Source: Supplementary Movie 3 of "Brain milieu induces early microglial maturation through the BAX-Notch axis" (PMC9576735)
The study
The authors use zebrafish and mouse embryos to ask how the surrounding brain influences young microglia, the resident macrophages of the brain, during embryonic development.

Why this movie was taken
It is part of tests on extracellular nucleotides such as ATP. Apyrase, an enzyme that breaks down ATP, was injected into the midbrain of living, anaesthetised wild-type embryos. The line is Tg(coro1a:Kaede): the coro1a promoter drives Kaede (shown green) in myeloid cells, including microglial cells; other tissue is unlabelled. Left panel: control buffer; right panel: apyrase. The movie legend gives 60 hours post-fertilization; the main text gives 3 days for the apyrase injection, so the exact stage is slightly unsure. Confocal time-lapse, one image every 5 min for 195 min; each is a projection of 16 planes 5 µm apart (about 80 µm deep). The clock reads hours:minutes, 00:00 to 03:15. Scale bar 50 µm.

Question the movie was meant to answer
How do the labelled cells in the midbrain behave over time, in shape, position and movement, with control buffer and with apyrase?

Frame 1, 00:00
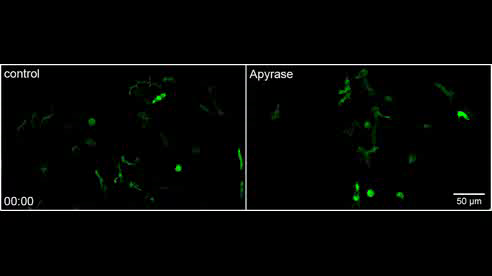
Young microglia are settling in the midbrain of both embryos, and coro1a-driven Kaede shows them against unlabelled neural tissue. In zebrafish, precursors enter the optic tectum from outside between 2 and 3 days, mostly around its lateral and ventral edges, encouraged by dying neurons and by nucleotide signalling (PMC9386030); tectal numbers rise from about 5 to over 30 in that day (PMC8651297). The control of another movie from this study shows the accompanying change of state: few, long-thin, mobile cells at 2 days, many rounded cells that stay put at 3 days. Apyrase degrades ATP and ADP, so the experiment asks whether colonisation, shape and motility need them. It also raises AMP and possibly adenosine, so an effect need not come from ATP loss alone.

At the start, control cells lie on both sides of the field, probably the two tectal lobes, with branched cells between them near the probable midline and some rounded, process-poor cells. In the apyrase embryo most cells lie in a band along the probable midline and few occupy the sides. The enzyme may already have acted, but one embryo per condition cannot separate this from natural variation. Rounded cells could be resident amoeboid microglia, cells about to divide, or other myeloid cells, since coro1a is not microglia-specific. A single, poorly resolved frame cannot show motility or finer shape.

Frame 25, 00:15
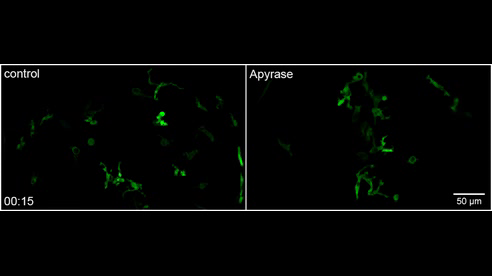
Microglia in both embryos are actively remodelling, so apyrase has not frozen their cytoskeleton. In the apyrase embryo, a round cell at one end of the midline band becomes lobed by 00:05 and irregular by 00:10; by 00:15 its neighbourhood holds long, branched processes, probably built by local actin polymerisation. About two thirds of the labelled area in this embryo lies in the band, against roughly a quarter in the same strip of the control.

In the control's lateral territories, several compact cells, one with a ring-like outline, hold their positions to within a few µm, as amoeboid microglia that have settled would, while branched cells near the midline rework their arms. A brighter round control cell is different: it holds its shape until 00:05, becomes lobed by 00:10, then appears as two adjacent pieces. Division fits, but so does one cell spreading with a thin bridge too dim to see. Another bright control cell shifts roughly 30 µm while changing shape. Bright elongated cells at the sides of both embryos appear or vanish between 5-min images; these may be faster myeloid cells, perhaps neutrophils or cells in vessels, so they should not be counted as microglial migration.

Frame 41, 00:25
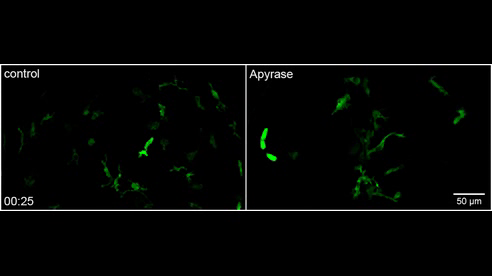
Microglia in both embryos are extending processes and moving, so apyrase has not abolished motility here. Beside the central band, the round apyrase cell seen at 00:15 has gone; an elongated cell occupies nearly the same place by 00:20 and lies closer to the band by 00:25, probably the same cell polarising and crawling. Within the band, another cell extends a process that is over 50 µm long by 00:25, while the cluster at one end stays branched.

The bright control cell elongates and travels about 50 µm in 10 min, ending with a forked front that suggests a guiding leading edge. At about 5 µm/min, it could be a mobile macrophage or a neutrophil. The paired control pieces now appear linked by fine processes, which weakens my division reading, though two touching cells remain possible.

Three smooth, very bright cells appear abruptly at the apyrase embryo's side at 00:25. They are probably passing myeloid cells, perhaps intravascular, rather than microglia leaving the band, which remains distinct from the control's wider spread.

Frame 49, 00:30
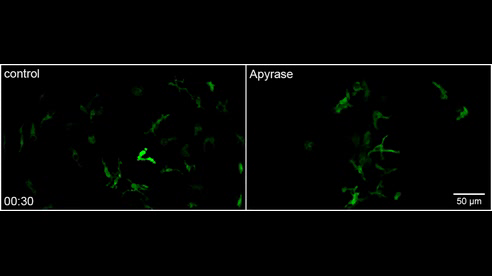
Microglia in both embryos are redirecting their processes while most cell bodies stay put, which fits local surveillance more than travel. In the apyrase band, the cell with the long curved process becomes a cross-shaped cell with several thin arms within 5 min, probably retracting one protrusion while actin drives out others. At the end of the band, the long process leading to a round body is no longer visible, though the body remains. Apyrase has therefore not blocked branching or retraction here, but the cells still remain mostly in the band.

The bright control cell bends into a V: one arm stays near its former forked front and another extends about 25 µm in a new direction, as if it were turning by choosing a new leading edge. Nearby, an elongated control cell shortens into a compact one.

The three very bright apyrase cells vanish within one interval, supporting brief passage, perhaps in a vessel. A dim cell now lies about 30 µm closer to the band, but its identity is uncertain.

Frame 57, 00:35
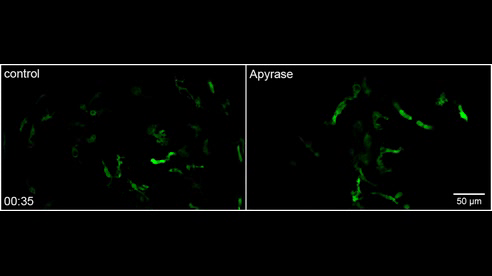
Microglia in both embryos keep reshaping within 5 min, and in control one cell completes a turn. The bright V-shaped control cell withdraws the arm at its former forked front. Its bulk now sits near the tip of the newer arm, with a fresh extension beyond it, a net shift of about 25 µm. This supports my idea that it steers by keeping one of two competing fronts, with the loser presumably retracted by actomyosin. Just beyond it, an elongated control cell contracts into a crumpled cell with looped lobes. A small control cell now forms a ring with a dark centre, perhaps around a phagosome, though engulfed material is unlabelled.

In the apyrase band, the cross-shaped cell loses most of its arms but keeps one, and now joins or overlaps its neighbour in a C shape. Another cell stretches toward a ring-shaped one. Process turnover therefore continues, still mainly within the band.

Two smooth, very bright cells appear abruptly, end to end along a shared line, strengthening the vessel interpretation without proving it.

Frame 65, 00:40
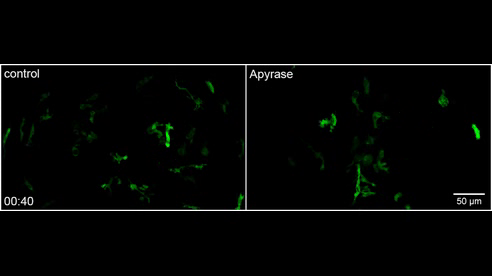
Microglia in both embryos are switching between extended and compact states, and the apyrase cells do so as readily as controls. Beside the apyrase band, the cell that had stretched toward a ring-shaped neighbour retracts into a compact, many-lobed cell about 20 µm away. The C-shaped pair also loses its long arm, presumably by actomyosin contraction, while cells at the band's end build or straighten a process of roughly 60 µm. Outside the band, a ruffled cell rounds up in place with one short tail and a mottled interior, possibly phagosomes or vacuoles. The band itself persists, as does a group of dim, round cells within it.

In control, the bright cell has probably turned again, ending about 35 µm away against the looped cell; contact or overlap in depth are both possible. The formerly linked pair is now clearly apart, so touching cells look likelier than one spread cell. The small ring has become irregular, making its phagosome reading less secure.

The end-to-end apyrase cells vanish within one interval, again consistent with vascular transit. Another bright side cell has perhaps moved 35 µm, like a fast neutrophil.

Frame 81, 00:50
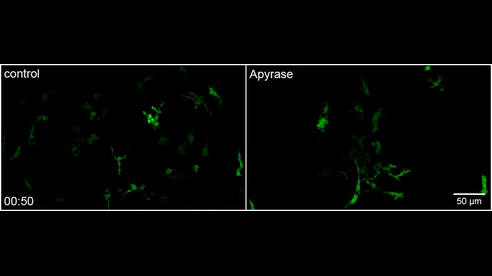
The two embryos now differ most in their quiet cells. In control, compact, dim cells occupy both lateral territories, probably the tectal lobes, and several have kept their places since 00:05, drifting only about 0.3–0.6 µm/min. This fits settled amoeboid microglia, the form seen in tectum in other zebrafish work (PMC8501082). The corresponding apyrase territories hold almost none.

Apyrase microglia instead show some of their strongest branching so far. At the band's end, a compact cell becomes forked by 00:45, and by 00:50 branched arms reach about 60 µm sideways, while the neighbouring long process grows to nearly 80 µm and curves. Actin-based outgrowth evidently survives, and arms now extend beyond the band. The mottled round cell stretches, then becomes branched about 30 µm away, so its rounding was reversible.

In control, a peripheral cell largely anchored in place shortens its long process while growing others on the opposite side, as in surveillance. The bright cell contracts against its looped neighbour by 00:45; by 00:50 only one cluster of bright lobes remains. Overlap, departure of one cell or engulfment could explain this; fusion is not shown. Nearby, a long, linked shape resolves into two small round cells, perhaps touching cells that withdrew their processes.

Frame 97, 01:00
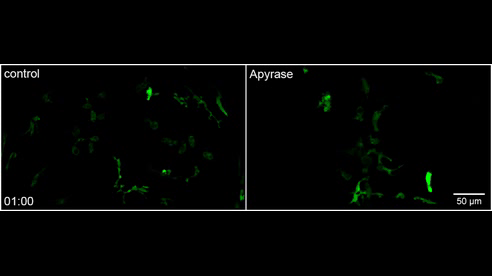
Microglia in the apyrase embryo are withdrawing or redirecting the broad branches they had just built, so that outgrowth was transient, as sampling would predict. By 00:55 the forked arms are replaced by a three-armed cell beside the band's dim, round cells; by 01:00 its arms are thinner and curved around one of them. The long process at the band's end persists until 00:55, then collapses within 5 min into a short, branched cell, presumably by actomyosin contraction. A neighbour lies farther from the band by 00:55, trailing or extending a long process. Confinement to the band is therefore incomplete.

In control, the bright cluster resolves into a bright elongated cell, about 35 µm away, and a dimmer branched one. Overlap or contact thus looks likelier than my earlier engulfment option. The bright cell then compacts in place, while the branched one probably approaches another ramified cell. One small round control cell becomes a doublet; division is possible but unproven. The compact cells of both lateral territories stay where they were.

A very bright, rod-like apyrase cell crosses into view from the edge: a similar cell touches the field's border at 00:55 and lies well inside by 01:00. If they are one cell, it covered about 65 µm at roughly 13 µm/min, a neutrophil-like crawl.

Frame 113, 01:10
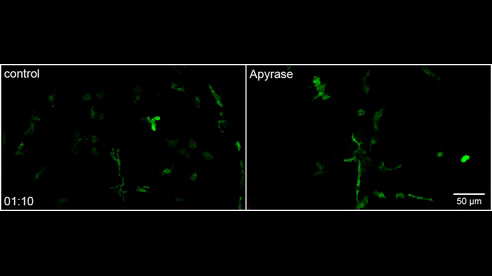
Microglia in the apyrase band keep rebuilding long processes, now along the band's own axis. A spread, many-armed cell dominates the middle of the band at 01:05, while the branched cell at its end narrows; by 01:10 a straight process of about 65 µm joins or overlaps a branched cell above it. Elongation of one cell or end-to-end contact would both fit. Beside the band, the many-lobed cell that had compacted there gains a second lobed neighbour at 01:05, which comes in from the field's edge, and the two meet or overlap by 01:10.

The very bright rod-like apyrase cell has probably moved about 50 µm by 01:05, turned, then shortened. At roughly 10 µm/min with changing orientation, a crawling neutrophil fits better than a cell carried by blood.

In control, the bright cell travels about 25 then 45 µm and becomes three-lobed, while the long beaded branched network breaks into separate, shorter cells. The small doublet is again one irregular cell, weakening division.

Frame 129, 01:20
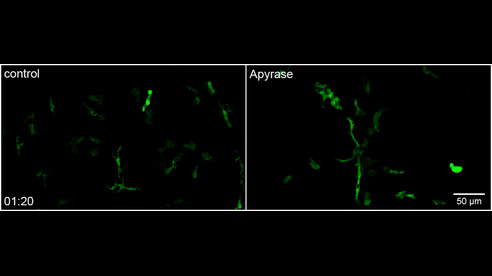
Microglia in the apyrase band are stabilising some processes while extending others, a slower phase than the collapses seen earlier. The straight process of about 70 µm persists through both intervals. Above it, the short arm lengthens and forks by 01:15, then becomes one curved arm of about 50 µm, as expected if one competing tip is kept and the other withdrawn. Whether this chain is one cell or several in contact remains unclear. Away from the band, the lobed pair packs into a frilled cluster, then stretches about 20 µm toward the band, probably by ruffling at its edge.

The very bright apyrase cell slows to roughly 2.5 µm/min, folding into a crescent and then putting out a small lobe. This supports amoeboid crawling over passive transport, but makes neutrophil identity less secure.

In control, the bright cell polarises, moves about 35 µm and becomes dumbbell-shaped. On the probable midline, two separate ramified cells come to touch or overlap, forming a T-shaped array. Both embryos thus retain extension and migration.

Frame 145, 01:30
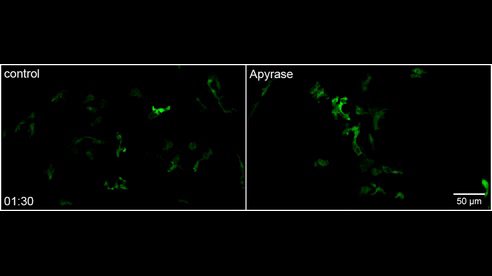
Microglia in the apyrase band now pull in the long straight process I had described as stabilising, so it was another transient state. Its far end retreats about 30 µm by 01:25, while the frilled cluster above opens into looped lobes and meets or overlaps the chain. By 01:30 the straight arm is gone, leaving a small frilled cell, a bright lobed crescent and a short branched cell. Three bodies favour several cells in contact over one, and the one-sided shortening suggests actomyosin retraction toward the cluster. The net effect is that labelled cell mass is shifting off the midline into one side, probably one tectal lobe; just over half now lies in the midline strip.

The very bright apyrase cell speeds up to roughly 6, then 7–8 µm/min, becoming lobed and then elongated at the field's edge. Such stop-and-go amoeboid crawling again suits a neutrophil, though a mobile macrophage is possible.

In control, the T-shaped array thins by 01:25 and separates into two cells by 01:30, as after brief contact. In one lateral group of compact cells, a cell holds an arched process of about 50 µm while its neighbours stay in place, and the bright cell keeps moving and reshaping.

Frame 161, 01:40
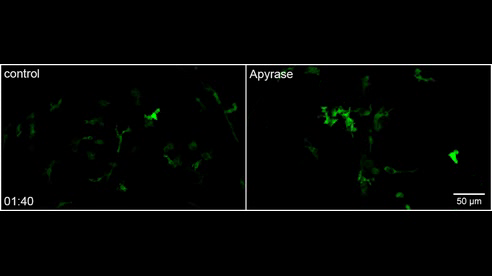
Microglia in the apyrase embryo are gathering into a tighter cluster just off the midline while still sending out fine processes. By 01:35 the lower branched cell has drawn in about 25 µm of its tail toward the crescent, presumably by actomyosin retraction. The crescent opens into looped lobes, and by 01:40 the group forms an arch about 50 µm wide. A neighbour with a ring-like outline, whose dark centre could be a phagosome or nucleus, flattens and puts a thin process toward it, so attraction or contact is possible. At the band's other end, a cell holds a process of about 50 µm, so long-process formation survives.

The very bright apyrase cell reverses at the field's edge and crawls toward the band, roughly 3, then 10 µm/min; this again suits a neutrophil or mobile macrophage.

In control, a midline microglial cell straightens, then forks at one end into two arms, as if sampling. A cluster below it on the midline separates into two cells, one extending a curved process. The bright cell mostly reshapes in place, and the compact lateral cells barely move.

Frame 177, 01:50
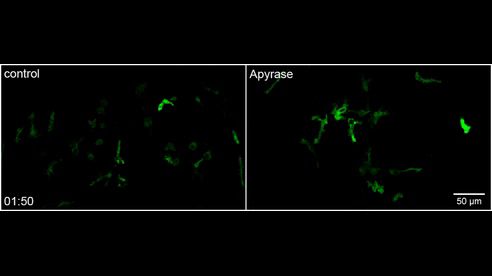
Microglia in the apyrase embryo break up the tight cluster they had just formed, so their gathering was brief contact rather than lasting aggregation. By 01:45 one outer cell stretches into a branched form about 55 µm long; by 01:50 three bodies are distinct, the middle one with looped lobes, which confirms several cells. The cell with the long process retracts its tip slightly, then re-extends it with a thicker, forked end while its body shifts roughly 10 µm the same way, perhaps starting to crawl along its own protrusion.

In control, the forked midline cell withdraws both arms into a straight rod by 01:45, then moves about 20 µm toward the midline pair with fresh branches on that side. The bright cell leaves a dim rounded neighbour it had touched or overlapped, at about 7 µm/min; the neighbour itself stays put.

The very bright apyrase cell turns away from the band again, at roughly 4, then 6 µm/min, so its approach was not sustained attraction.

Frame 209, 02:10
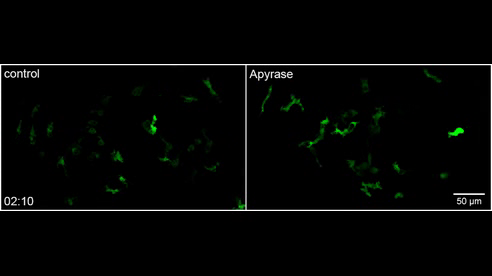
Microglia in the apyrase embryo link up again, but only briefly. By 01:55 the outer branched cell swings into line with its looped neighbours, and by 02:00 they form a roughly 135 µm chain reaching from the midline into one lobe. By 02:05 it has broken into separate cells, the outermost now well to the side and still branched at 02:10. Protrusion and contact thus survive here, and the shift off the midline continues: less than half of the labelled area now lies in the midline strip. The cell with the forked process withdraws it, thickens, then compacts slightly backward, so my suggestion that it was starting to crawl along that protrusion was wrong. At the band's end, a process stretches along the axis, then collapses into a frilled cell.

In control, the rod-like cell sprouts fine branches, then contracts into a compact, ruffled cell. The bright cell reshapes locally until 02:05, then travels about 40 µm back to its dim rounded neighbour, perhaps re-inspecting it.

The very bright apyrase cell nearly stops and rounds up by 02:00, then re-protrudes and crawls toward the band at 3–4 µm/min, again amoeboid.

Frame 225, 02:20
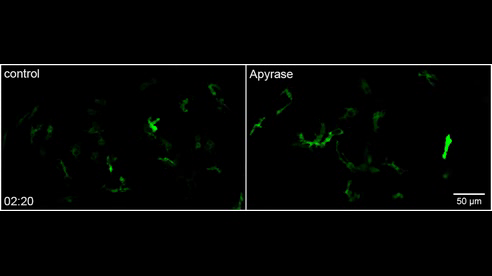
Microglia in the apyrase embryo are moving both together and apart. By 02:15 the looped cell and its branched neighbour have rejoined, and by 02:20 they form a U-shaped array about 70 µm wide inside one lobe, so contact is renewed rather than permanently lost. From the midline, a thin curved process about 45 µm long reaches toward this array by 02:20, probably fast actin-driven outgrowth. Meanwhile the two outlying cells stretch and shift farther from the band, the outermost by probably 45 µm, so translocation persists as well as sampling. A separate cell opens into a ring-like body with a curved arm, then withdraws the arm within 5 min.

In control, the bright cell extends to about 45 µm, then pulls back into lobes near its starting place, suggesting a probe rather than migration. The ruffled midline cell lengthens toward the midline pair, while compact lateral cells keep their places.

The very bright apyrase cell pauses as a compact lobed body, then elongates and moves at roughly 4–5 µm/min almost perpendicular to its former axis, again amoeboid.

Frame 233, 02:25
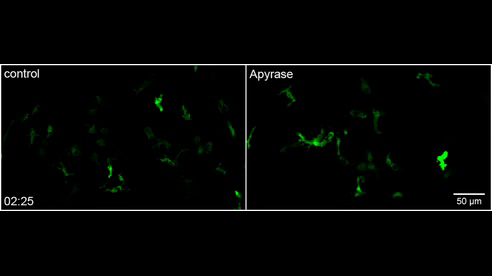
Microglia in the apyrase embryo are contracting some protrusions while redirecting others. The U-shaped array draws in around a brighter centre, keeping branched arms and looped lobes, so this contact has outlasted one interval. The thin curved process below it thickens into a roughly 40 µm strand that no longer visibly joins the cells beneath; its owner has probably moved its body into it, though simple withdrawal of the lower end would look similar. Of the two outliers, the nearer retracts its tail and branches, while the outermost shifts about 20 µm farther out to the field's edge.

In control, the bright cell travels about 35 µm away from its dim neighbour, roughly 7 µm/min, so what I called a probe was followed by real migration. The cell beside the midline pair sprouts forked processes.

The very bright apyrase cell continues along its long axis at about 5 µm/min, shortening into several lobes, as expected of amoeboid crawling.

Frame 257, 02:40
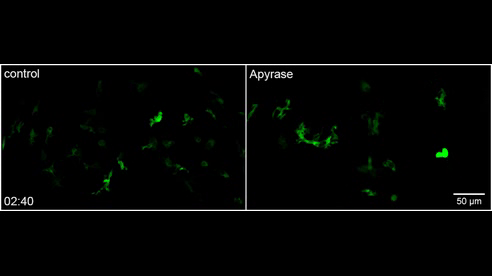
Microglia in the apyrase embryo now hold a contact longer than most earlier ones. The U-shaped array opens looped lobes, puts out an upright arm by 02:35, then pulls in to a frilled arc about 65 µm wide. Its cells have stayed together, or overlapped in depth, for about 20 min while their processes keep turning over. The adjoining strand is gone by 02:30, when a new ring-like lobe and long arm appear at the array's near end, so its owner has probably joined. A cell from the midline would then have entered this lobe, in line with the midline strip's falling share. The nearer outlier stretches thin, then contracts and re-branches. A cell on the band's opposite side crawls roughly 35–40 µm and changes from elongated to ruffled, so apyrase still permits translocation.

In control, the bright cell reverses, moving about 35–40 µm in 10 min. One midline cell withdraws roughly 25 µm, while its neighbours come to form one branched outline, probably a new contact or overlap.

The very bright apyrase cell shows a bean shape, then spiky protrusions, then two smooth lobes, with little net travel, as in an amoeboid pause.

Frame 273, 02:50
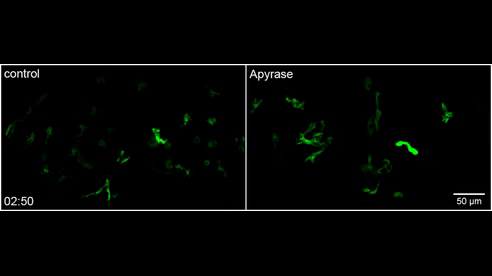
Microglia in the apyrase embryo are translocating as well as sampling. The cell on the band's opposite side stretches to about 45 µm by 02:45, with a fork behind and a looped tip ahead. By 02:50 its rear has drawn in and its branched body lies roughly 25 µm away, near that tip. This extend-then-pull sequence suggests actin-driven protrusion, anchorage and actomyosin retraction. A dim band cell lengthens along the band's axis to nearly 60 µm. The long-lasting U-shaped array loosens by 02:50 into a looped group and a branched piece beside it, so even this contact is probably reversible.

In control, the branched outline on the midline gains two diverging arms, the longer about 45 µm; overlapping cells remain possible. The bright cell continues the same way at only about 3 µm/min, reshaping its lobes.

The very bright apyrase cell ends its pause and crawls toward the band at roughly 4, then 7 µm/min, narrowing into a dumbbell. Such a deformable body again suits amoeboid movement.

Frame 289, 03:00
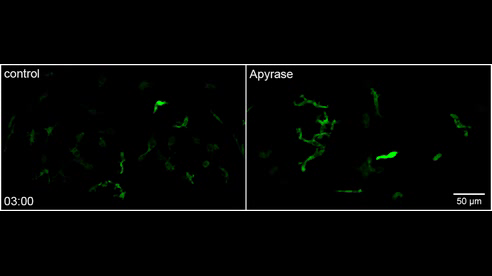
Microglia in the apyrase embryo are spreading their contacts outward. The loosened U-shaped array raises an upright arm by 02:55 and by 03:00 opens into a branched chain about 100 µm long, so its cells remain linked or overlapping. The nearer outlier stretches to about 50 µm alongside it. At the band's end, a hooked cell throws out a straight sideways process of roughly 55 µm, then pulls in its rear by about 30 µm, repeating the extend-then-pull sequence and loosening band confinement further. The cell on the opposite side also moves about 25 µm farther out.

In control, the bright cell leaves its dim neighbour at about 10 µm/min, then pauses and narrows, so its earlier slow phase was temporary. The midline pair's arms break into pieces by 02:55 and form a beaded arch by 03:00, probably different cells overlapping.

The very bright apyrase cell withdraws the end nearest the band before moving about 45 µm toward it, so its approach was interrupted rather than steady. A dim, smooth oval cell appears abruptly behind it; its origin is unknown.

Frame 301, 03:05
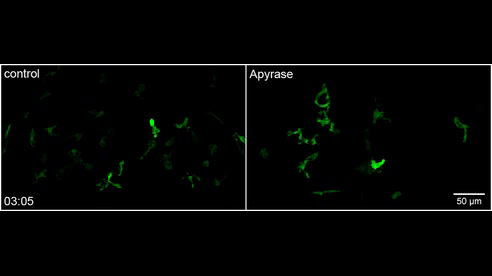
Microglia in the apyrase embryo break up another chain of contacts while single cells keep crawling, so these links remain temporary. The roughly 100 µm array separates into three groups, and where the outlier lay stretched beside it there is now a loop about 25 µm across around an empty-looking space of roughly 15 µm. The outlier has probably curled its processes around unlabelled tissue; a phagocytic cup or large vacuole is possible, but the space is large for one dying neuron. The cell on the opposite side gathers its body about 25 µm toward its thin tail, reversing its outward travel and keeping one fine process. The straight cell at the band's end slides about 35 µm along its axis, so whole-cell translocation persists.

In control, the bright cell travels about 30–35 µm and rounds up, with beaded lobes behind it or an overlapping neighbour. The midline arch becomes a compact, many-armed shape.

The very bright apyrase cell folds into a crescent while continuing toward the band at about 4 µm/min. The dim oval cell disappears, fitting brief passage.

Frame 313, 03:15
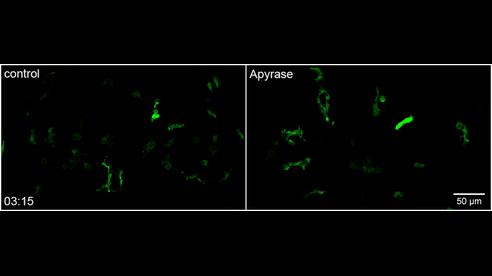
Microglia in both embryos are still reshaping and moving as the movie ends. The apyrase loop collapses into a lobed line by 03:10 and reopens as a fenestrated loop by 03:15, so a changing arrangement of processes or touching cells is likelier than a stable vacuole. Below it, one cell forks, then stretches to about 45 µm, while the straight cell shortens. A round body about 10 µm wide appears beside a slender dim cell; it could be a new neighbour or a shed piece. The very bright apyrase cell breaks off its approach and crawls away from the band at roughly 7–9 µm/min, straightened into a rod. The bright control cell reverses again, while the midline control cells separate and one raises a long upright arm.

Apyrase therefore did not abolish remodelling or motility here. What it lacks is the control's settled state: control keeps compact, nearly stationary cells in both lobes, whereas apyrase branched cells have drained from the midline, now about a fifth of the labelled area, mainly into one lobe without rounding up there. This is what delayed, less mature colonisation would look like, but one embryo each cannot establish that.

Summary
Young microglia, with some other coro1a-Kaede myeloid cells, populate the midbrain differently in the two embryos. In control, compact, dim cells sit in both lateral territories, probably the tectal lobes; several keep their places for 30–90 min, drifting below 1 µm/min, while branched cells near the probable midline and at the edges keep reshaping. Apyrase cells start mostly in a midline band, with the lobes nearly empty. They extend and withdraw processes within 5 min, presumably through actin polymerisation and actomyosin contraction: branched arms reach about 60 µm at 00:50, and a straight process of about 70 µm at 01:20 is gone by 01:30. Over the movie the midline share of labelled area falls from about 68% to 20%, while labelled area in one lobe rises about sixfold and the other lobe does not gain. On the way, cells meet and part: a 135 µm chain at 02:00 separates by 02:05, and a U-shaped array lasts from 02:20 to about 02:45, then loosens. Few of the arriving cells round up and stay. Control keeps about a fifth to a quarter of its labelled area in the midline strip throughout.

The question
The movie answers this partly. Apyrase did not abolish remodelling or movement (00:50, 01:30, 02:50). It differs in state and position: control shows about eight compact cells per image in the lateral territories, apyrase about two, and anchored compact cells are almost confined to its midline. In the study's other movie, 3-day controls show many rounded, stationary cells, whereas 2-day embryos, and 3-day mutants in the cell-death gene *bax*, show few, long-thin cells. The apyrase embryo resembles the latter, as if tectal colonisation and settling were delayed when nucleotides are degraded. This agrees with nucleotide signals promoting precursor entry (PMC9386030). A crude measure of image turnover was equal in the two embryos, so a general speed difference is not shown. One embryo each, no pre-injection view and unmeasured ATP prevent a causal conclusion.

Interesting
First, the apyrase band empties mainly into one lobe. Late colonisation, fading enzyme activity, an uneven injection or ordinary wandering could explain it. I am confident of the shift, not its cause; some of the arriving cells come from the field's edge rather than the band. Longer tracking in many embryos, with an ATP sensor, heat-inactivated apyrase and adenosine-receptor blockade, would separate these.

Second, apyrase microglia repeatedly join in chains or arrays, then separate (02:00–02:05, 02:20–03:05). Contact might help them space themselves. Separation is clear, but true touching is uncertain because projection hides depth. Mosaic Kaede photoconversion with faster three-dimensional imaging would test this.

Third, one smooth, very bright apyrase cell crawls with pauses and reversals at up to about 10 µm/min (01:00–03:15), and one bright control cell also travels and reverses for most of the movie. Neither is typical of its embryo. I am confident of amoeboid movement in the apyrase cell, not identity; neutrophil (mpx) and macrophage (mpeg1) reporters would tell.

